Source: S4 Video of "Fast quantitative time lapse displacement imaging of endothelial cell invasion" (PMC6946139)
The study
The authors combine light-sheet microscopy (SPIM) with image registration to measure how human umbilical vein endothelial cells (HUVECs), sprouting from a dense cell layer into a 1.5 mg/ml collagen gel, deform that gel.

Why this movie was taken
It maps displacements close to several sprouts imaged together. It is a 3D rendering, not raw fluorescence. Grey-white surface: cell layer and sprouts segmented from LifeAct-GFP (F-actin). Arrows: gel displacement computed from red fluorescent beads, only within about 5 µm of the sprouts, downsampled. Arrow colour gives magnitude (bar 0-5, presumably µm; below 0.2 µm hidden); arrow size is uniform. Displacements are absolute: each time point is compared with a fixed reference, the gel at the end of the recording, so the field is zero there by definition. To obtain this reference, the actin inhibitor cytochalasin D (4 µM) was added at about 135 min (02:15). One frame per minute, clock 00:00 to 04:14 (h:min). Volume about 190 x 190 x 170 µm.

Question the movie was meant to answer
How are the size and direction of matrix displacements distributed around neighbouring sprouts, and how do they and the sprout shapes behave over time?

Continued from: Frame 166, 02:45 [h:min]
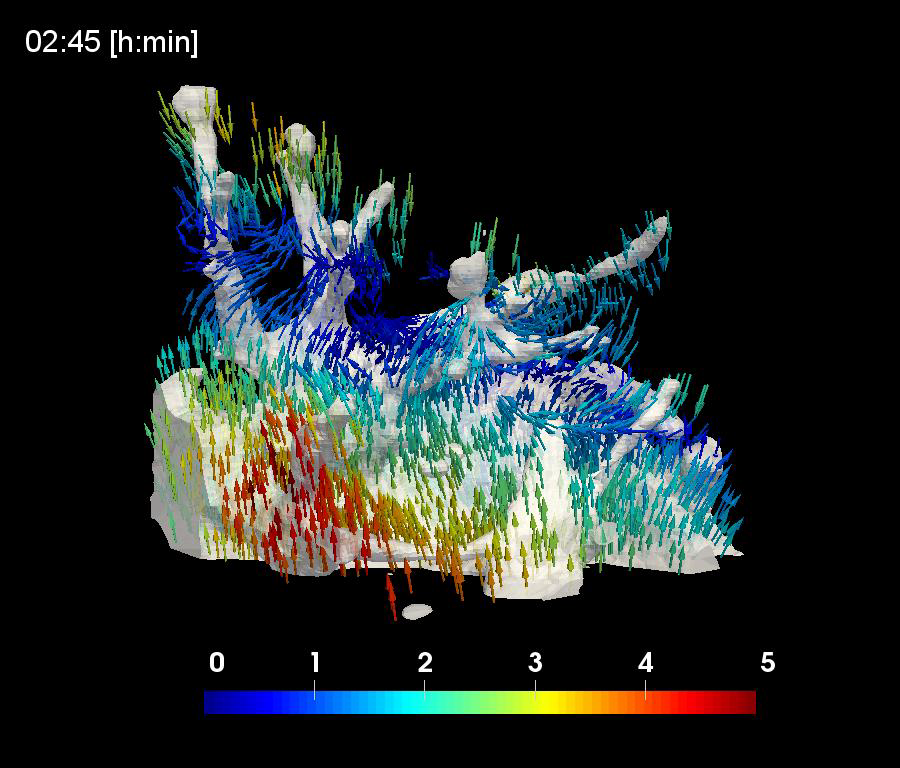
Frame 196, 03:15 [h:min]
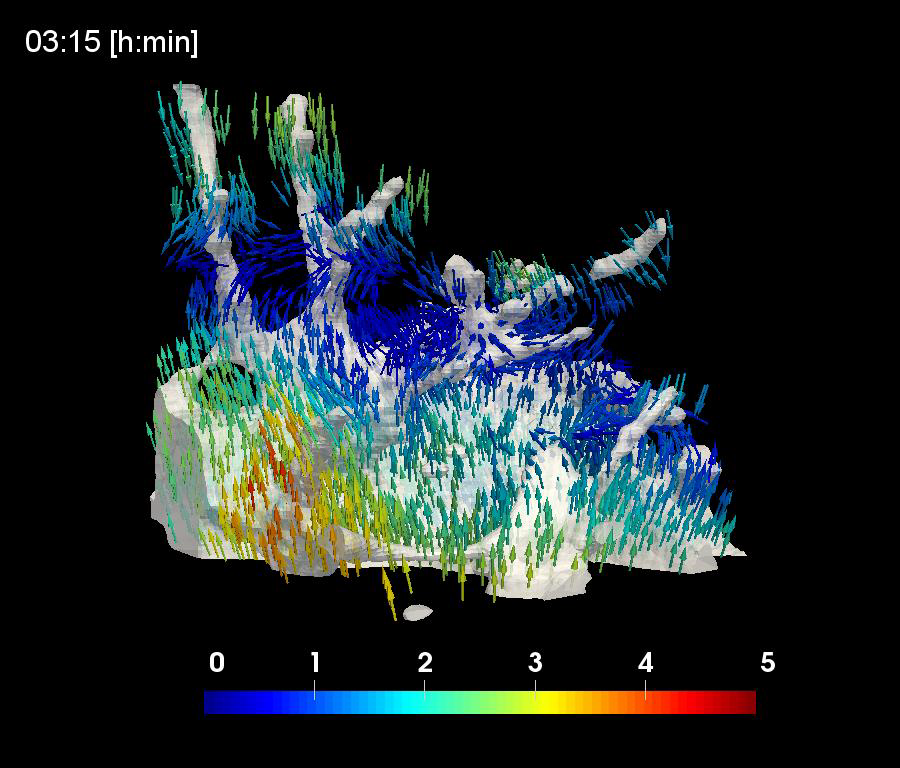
The endothelial layer and sprouts now release the gel together, as expected if cytochalasin D is removing their contractile support. After a brief rise at 02:50, near-edge displacement falls steadily from 4-5 to about 2.5-4 µm. It drops from about 3 to 2-2.5 µm at the tall pair's tips, and from 1-2 to mostly under 1 µm around the far stub's base. Directions barely change and gel still converges on that base, so the same pull is fading and the collagen is probably recoiling elastically. This spread fits a drug effect better than the earlier regional easings, although displacement must approach zero toward the reference.

The sprouts do not simply collapse. The slender sprout's knob narrows and extends by very roughly 10 µm, far more than gel recoil explains and at more than twice its slow pace before the drug. Another sprout in the same study also lengthened, by about 20 µm, in the hour or so after the drug, so loss of contractility may let shafts extend. The far stub tapers before blunting again by 03:15. The knobs noted at 02:45 were therefore transient and weak evidence for actin clumping. A new gap in the slanting sprout at 03:15 may mark F-actin thinning below segmentation.

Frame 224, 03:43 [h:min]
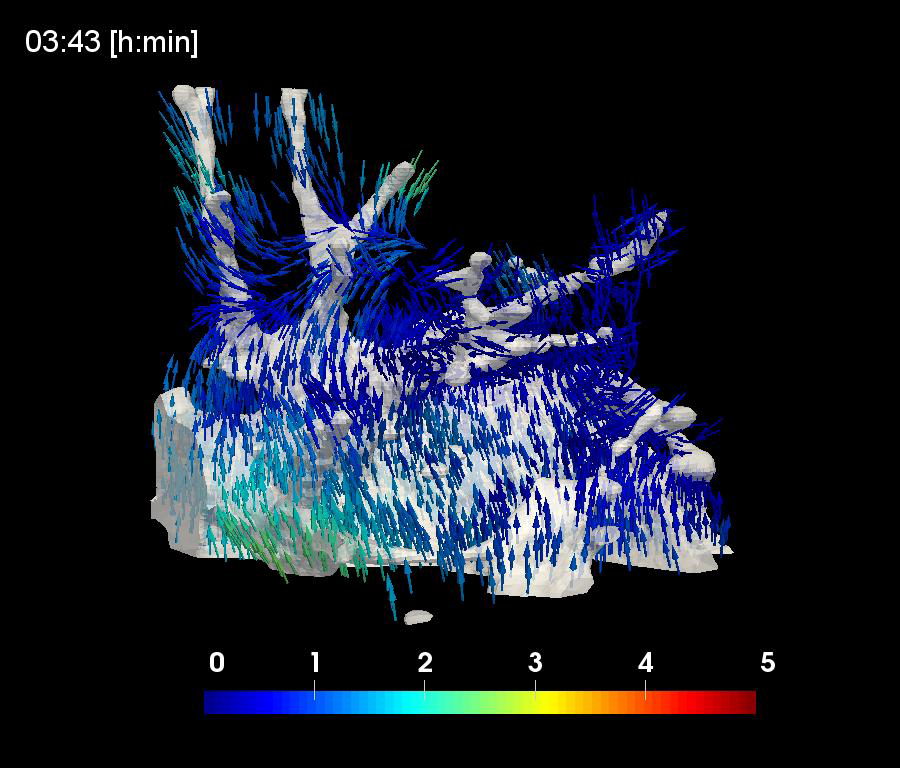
The endothelial layer keeps letting go of the gel, now about 90 minutes after cytochalasin D, and loses roughly half of its remaining hold. Apart from a slight rise around 03:30, near-edge displacement falls from about 2.5-4 to mostly 1-2.5 µm, and from 1.5-2 to under 1 µm at the layer's opposite end. Upper shafts of the tall pair mostly drop to about 1-1.5 µm, and convergence on the far stub's base fades below 0.5 µm. Largely preserved directions fit elastic recoil as actomyosin support fails, though the fixed reference also forces this decline.

Actin structures now fragment and round up: the far stub swells into a mushroom, separates from its base by 03:38 and becomes a knob, while the near sprout at the opposite end shortens into rounded lobes after 03:34. This supports actin clumping better than the earlier knobs did; in another drug-treated sprout of the same study, F-actin gathered into bright clumps within about 45-75 minutes. Yet the forked group's arm extends a few micrometres and its tip keeps about 2-2.5 µm, suggesting incomplete inhibition. The slanting sprout's gap closes by 03:34, so it did not mark progressive actin loss.

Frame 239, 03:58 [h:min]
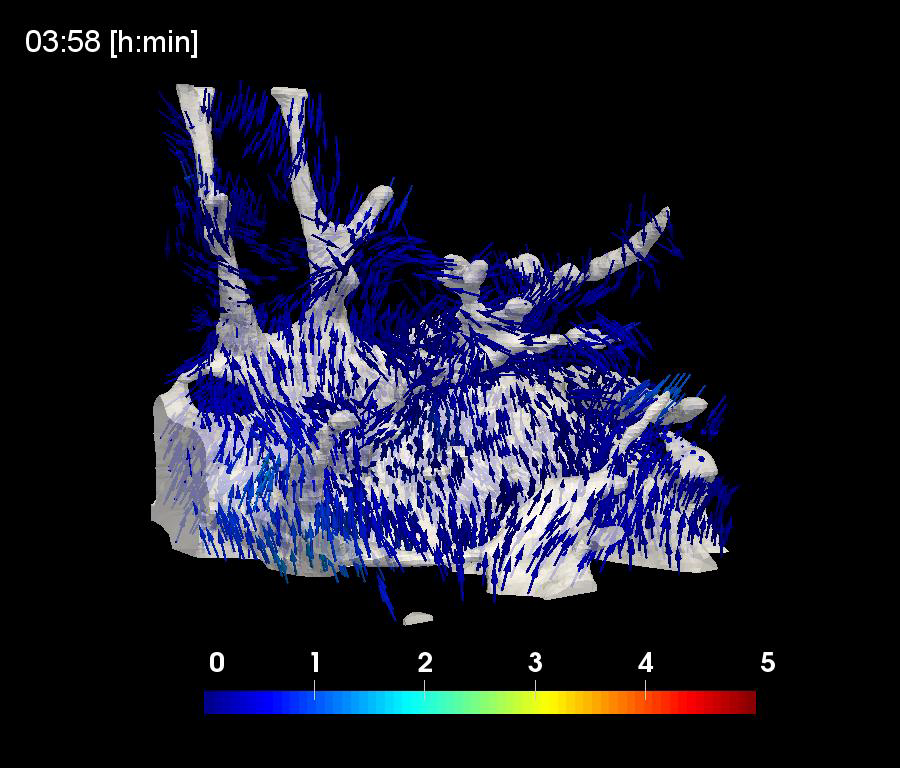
The endothelial layer and sprouts lose most of their remaining hold on the gel. Near-edge displacement falls from about 1-2.5 µm to mostly under 1 µm, and gel along the tall pair's upper shafts drops below about 0.5 µm. The collagen is probably still recoiling as contractile support fails, but proximity to the reference state also forces this fall, and the smallest arrow directions are becoming unreliable.

The forked group's arm gives way last: its tip displacement declines from 2-2.5 to under 0.5 µm, and after 03:53 it shortens and rounds. The incomplete inhibition suggested at 03:43 was therefore brief at most. The slanting sprout becomes beaded, then splits into rounded pieces while its outer segment stays in place, consistent with F-actin clumping; LifeAct cannot show whether the cell itself is severed.

Both tall shafts remain upright, so their form does not require strong pull. Displacement near the opposite-end sprout's tip rises to about 1 µm, possibly local residual traction or newly sampled gel.

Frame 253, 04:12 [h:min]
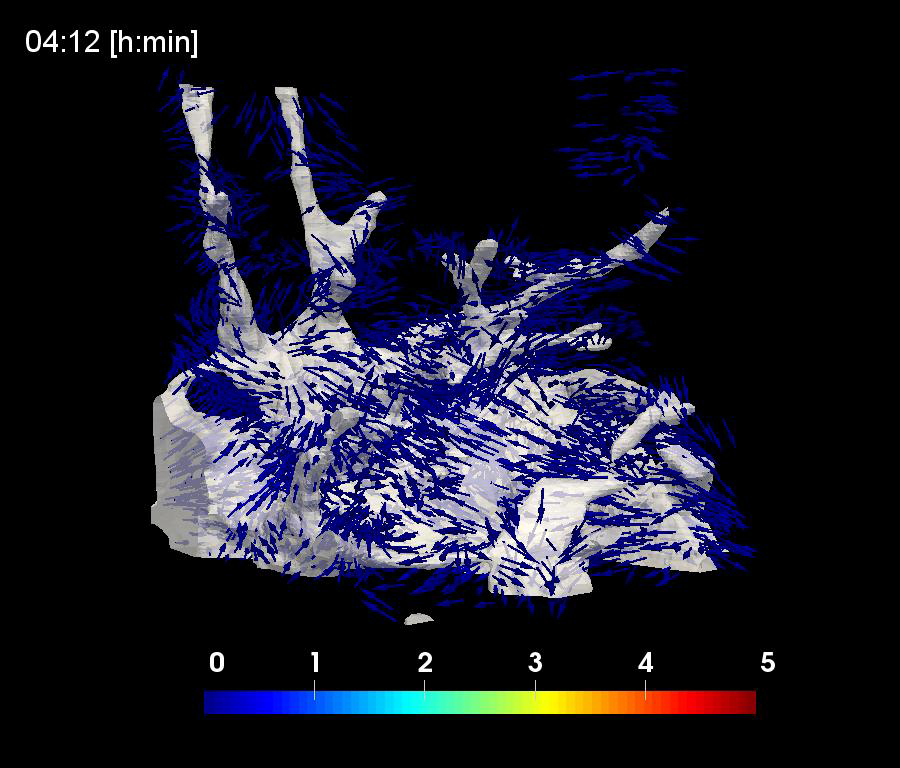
The endothelial layer and sprouts no longer displace the gel measurably from the post-drug reference. The last near-edge displacement, about 1 µm at 03:58, falls to roughly 0.5 µm or less by 04:05. The patch at the opposite-end sprout's tip outlasts it until about 04:07, favouring brief local residual traction. Between 04:05 and 04:12, gel over the layer loses its shared inward direction, so what remains is probably measurement noise or a small registration offset. Because the reference lies minutes ahead, this near-zero field cannot prove the gel is stress-free or unremodelled.

F-actin keeps rearranging without measurable pull. The slanting sprout's rounded pieces rejoin into a thin, continuous strand by about 04:05-04:07, so the split at 03:58 was not lasting fragmentation and is weaker evidence for clumping than I suggested. Both tall shafts thin in places yet stay upright, probably held by surrounding collagen and residual cytoskeleton.

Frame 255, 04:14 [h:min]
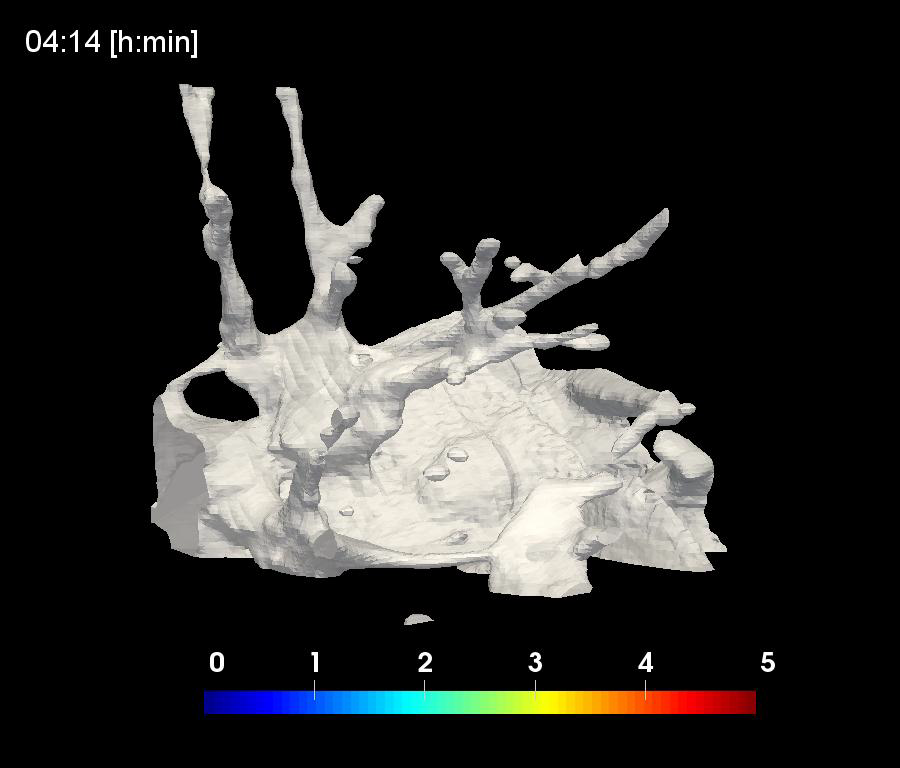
The gel shows no displacement at 04:14 because this frame is the reference and is compared with itself, so the vanished arrows do not mark a final release by the cells. A minute earlier, displacement was already about 0.5 µm or less, and directions around the tall pair had switched from mixed to mostly sideways. Such a rapid shared turn supports the small registration offset suggested at 04:12 over renewed traction.

The sprouts survive this loss of measurable pull as shapes. Both tall shafts stand, the slanting sprout remains continuous, and the far stub keeps two knobs. The tall sprout nearest the layer's edge narrows to a thread partway up, probably because F-actin there is thinning, although this is near the segmentation limit.

Across the movie, strain rose and eased regionally before cytochalasin D, then declined broadly afterwards, consistent with actomyosin-dependent tension and largely elastic recoil. Without an untreated control or an earlier stress-free gel, drug effect and permanent remodelling cannot be separated fully.

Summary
Endothelial sprouts invade collagen by extending F-actin protrusions while they and the parent layer pull on the matrix, presumably through integrins and actomyosin. At 00:00 they already displace it, by up to about 4 µm between the two tall sprouts. Displacement rises over 14 minutes, steps up gel-wide within one minute at 00:15, and spreads along the layer's near edge by 00:38. It eases regionally from about 00:48, pulses briefly at the opposite end near 01:08, recovers after 01:36-01:43, and loosens again from 01:59. A gap opens in the layer beside the tall sprout's base from about 00:45 and persists. Tips meanwhile extend, branch and retract independently: the far upright sprout collapses to a stub by 00:52, and the slanting sprout branches by 01:27.

Displacement steps up again in one minute at 02:15, as cytochalasin D is added. After 02:30 the layer, then the sprouts, release the gel, mostly below 1 µm by 03:58. This fits lost actomyosin support and elastic recoil, although the fixed reference forces an approach to zero at 04:14. Some F-actin structures bead or round up, but sprouts persist.

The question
The movie answers this partly. Displacements are uneven and point largely inward: from tips toward the layer, and from the near edge toward its interior (01:05, 02:07). They are strongest, 4-5 µm, between the tall neighbours and along the near edge, and weakest where pulls meet. The slanting sprout's outward field until 00:14 is an exception.

Fields stay regionally organised while magnitudes rise and fall; shapes change faster and do not track them consistently. After the drug, displacement declines broadly (03:43), whereas shafts remain (04:14). Summed neighbour traction cannot be separated from layer contraction, nor drug effect from approach to reference. The steps at 00:15 and 02:15 also change all outlines at once, so they may be physical disturbances or recording breaks. Arrows stop near sprouts, so range is unknown.

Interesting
1. Tension rises and eases regionally before the drug (00:32-00:48, 01:05-01:14, 01:43-02:07). This could be coordinated RhoA-myosin pulsing or adhesion turnover. I am fairly sure of these changes, which are local and span several frames, but not of any rhythm. Long untreated recordings with a RhoA biosensor, ROCK inhibition and cell-free gels would test it.

2. The slender sprout beside the tall one lengthens slowly from about 00:45, then more than twice as fast after cytochalasin D, beyond what gel recoil explains; another treated sprout in the same study lengthened by about 20 µm. Microtubule-driven extension once contractility falls, or incomplete inhibition, are possible. I am fairly sure of the elongation, less of its cause: F-actin redistribution could change the segmentation, and its flat end from about 03:20 suggests cropping at the volume's edge. A membrane label, vehicle control and nocodazole would help.

3. Tips extend or branch where displacement is low or falling (slanting sprout, 01:27; opposite-end sprout, 02:07). Protrusion may follow existing gaps or proteolysed paths. I am moderately sure, since brief forces may be missed. Faster imaging with collagen and adhesion labels, plus MMP inhibition, would test this.

